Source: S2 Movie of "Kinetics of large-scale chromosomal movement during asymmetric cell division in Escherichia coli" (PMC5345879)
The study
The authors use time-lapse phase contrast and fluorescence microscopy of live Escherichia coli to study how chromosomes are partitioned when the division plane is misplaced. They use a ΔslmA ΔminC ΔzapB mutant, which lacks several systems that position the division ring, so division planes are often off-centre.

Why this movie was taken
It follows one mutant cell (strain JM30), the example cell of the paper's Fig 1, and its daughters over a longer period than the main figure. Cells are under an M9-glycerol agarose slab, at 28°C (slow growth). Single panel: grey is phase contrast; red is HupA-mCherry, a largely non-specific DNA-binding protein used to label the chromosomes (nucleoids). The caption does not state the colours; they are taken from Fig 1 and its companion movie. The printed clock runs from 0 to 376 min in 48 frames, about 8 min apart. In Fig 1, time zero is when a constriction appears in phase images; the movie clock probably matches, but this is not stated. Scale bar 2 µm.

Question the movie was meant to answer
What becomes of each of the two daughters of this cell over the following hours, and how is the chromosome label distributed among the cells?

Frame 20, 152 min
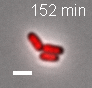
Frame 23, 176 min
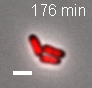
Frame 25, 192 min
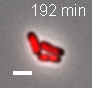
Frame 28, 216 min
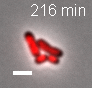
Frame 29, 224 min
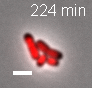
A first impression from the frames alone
HupA level diverges between sisters after a midcell division and is inherited. Seen: the sisters are about equally bright near 136 min, then the outer one brightens until the display saturates while the inner one dims. Both offspring of the inner one stay dim to the end. Bleaching and focus would affect neighbours alike, so they do not explain opposite trends. Inference: unequal HupA-mCherry synthesis with dilution, a heritable expression state, an unequal copy number of the hupA locus (extra replication or unequal partition), or a change in fluorophore maturation. The dim cells still segregate and divide, so severe DNA loss is unlikely, but a real DNA difference is not excluded.

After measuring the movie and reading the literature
Sister bacteria diverge in label despite equal growth
In one pair of sister bacteria that grew equally fast, one almost stopped gaining a fluorescent DNA-binding protein for about two hours while its sister kept gaining it; its daughters started at that low level and then began gaining the protein again.

Two sister cells were born together from a midcell division. Do they diverge in chromosome label, and do their daughters inherit the difference? In this single pair they do, but the measured form differs from "one brightens, one loses". Missing tests come first: there is no DNA stain, second reporter, raw image or bleaching control for this movie, so only net gain of label can be measured, not synthesis.

Fluorescence was recovered by subtracting the grey image, and cell lines were outlined through the movie. At 136 min the sisters match in nucleoid brightness (ratio 0.98). That is a crossing: the inner sister was about 10% brighter shortly before. Over the next two hours both enlarge about 1.6-fold. The outer sister doubles its label, a lower bound because it clips; the small-daughter line gains 1.8-fold. The inner sister gains 7%. It dims because it grows without adding label. It is unclipped, the plateau survives four mask thresholds, its phase image matches its sister's until about 260 min, and the neighbours rise in the same frames.

The inner cell divides near 224 min and both daughters are equally low, as expected if a stable protein is shared. From about 260-280 min the line gains label again, near the rate per area of its relatives, and the ratio declines. By the end all four inner-line cells remain dimmer than both outer-line cells, but they vary 1.5-fold. So the low level is passed on while the low gain is temporary, which argues against a fixed state.

Unequal DNA or gene copy is the main rival. Equal early totals, equal size, and the tight DNA-length relation in a related strain with the same three deletions speak against it. The twelvefold difference in net gain does not exclude it, because bleaching could magnify a smaller difference in synthesis. Stress is another rival: the outer line divides late. But in the ftsK mutant movie, where four neighbours also diverge, one of three bright cells grew more than the dim one, so brightness does not simply mark stalled growth. That movie shows divergence, not the same plateau with equal growth.

In the parts read, the authors use this movie only to show that both daughters are viable, and quantify label within single divisions. They show HupA and DAPI disagreeing during FtsK pumping, a different process. Fluctuating production and shared sub-lineage levels are established in E. coli. What remains is one clear HupA case of a known kind; its cause is untested.

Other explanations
1. DNA or hupA copy difference. Against: totals and areas near equal after division; the paper's DNA = 0.92(L-0.53), R = 0.93 predicts similar DNA in same-size sisters; B segregates and divides twice. For: no DNA stain here; and with bleaching a twofold synthesis difference could appear as a far larger difference in net gain, so the 12-fold ratio does not exclude it. About 18%.
2. Stress or light damage raises HupA in cells that divide late. For: A divides late and off-centre (about 270 min; B about 224); A2 and S1 had not divided by the end; S2 stays at 84-90 px from 264 min; in S4 the brightest long cell lyses. Against: A and B grow equally; in S4 only 2 of 3 bright cells had stalled (areas 80 to 192 min: 747 to 755, 503 to 558), while the third grew more (516 to 710, x1.38) than the dim cell (713 to 889, x1.25), a check. About 12%.
3. Bleaching or maturation specific to B. Bleaching common to the frame cannot separate neighbours by itself; slow maturation in B is untested. S2's total is also flat (11.8-13.0 from 264 to 376 min) in a cell that had stopped growing: no gain, or gain balanced by bleaching. About 5%.
4. Display, clipping or focus artefact. Against: B unclipped, thresholds agree, phase matches, same-frame comparison. About 3%.
5. Fixed heritable expression state. Against: B's net gain recovers. About 2%.

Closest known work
Nearest: PMC4750204 (opened, passages): E. coli time-lapse; production rate from the derivative of total fluorescence; noise (SD/mean) 0.48 in rate and 0.15 in concentration at slow growth; gene replication gives a twofold rise. Same: production fluctuates and label is diluted by growth. Differs: not HupA, many cells, not this mutant. Left as new: one HupA-mCherry sister pair with a near-zero net-gain interval and recovery. 
PMC10359894 (opened, passages): mar promoter on a plasmid; high and low sub-lineages persist for generations. Same: sub-trees share a level. Differs: induced promoter memory; here net gain recovers. 
PMC9565450, PMC5210684, PMC12151482 (not opened, search openings): models of protein fluctuation and dilution. PMC5345879 (source, opened): HupA unfaithful to DNA during pumping. No search hit reports HupA divergence between sisters.

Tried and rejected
Clipping, mask threshold, focus (phase darkness) and frame-wide intensity changes do not explain B's plateau. Different dilution in A and B rejected: areas match within 10%. Unequal partition at birth rejected for label: totals near equal, slightly favouring B. Fixed heritable state not supported: net gain recovers. A rule that bright cells are stalled cells failed in 1 of 3 bright S4 cells. Not used: cross-axis nucleoid widths (contaminated by neighbours), S at threshold 55 in frame 42 (segmentation failed), absolute fold changes in S4 (floor clipped).

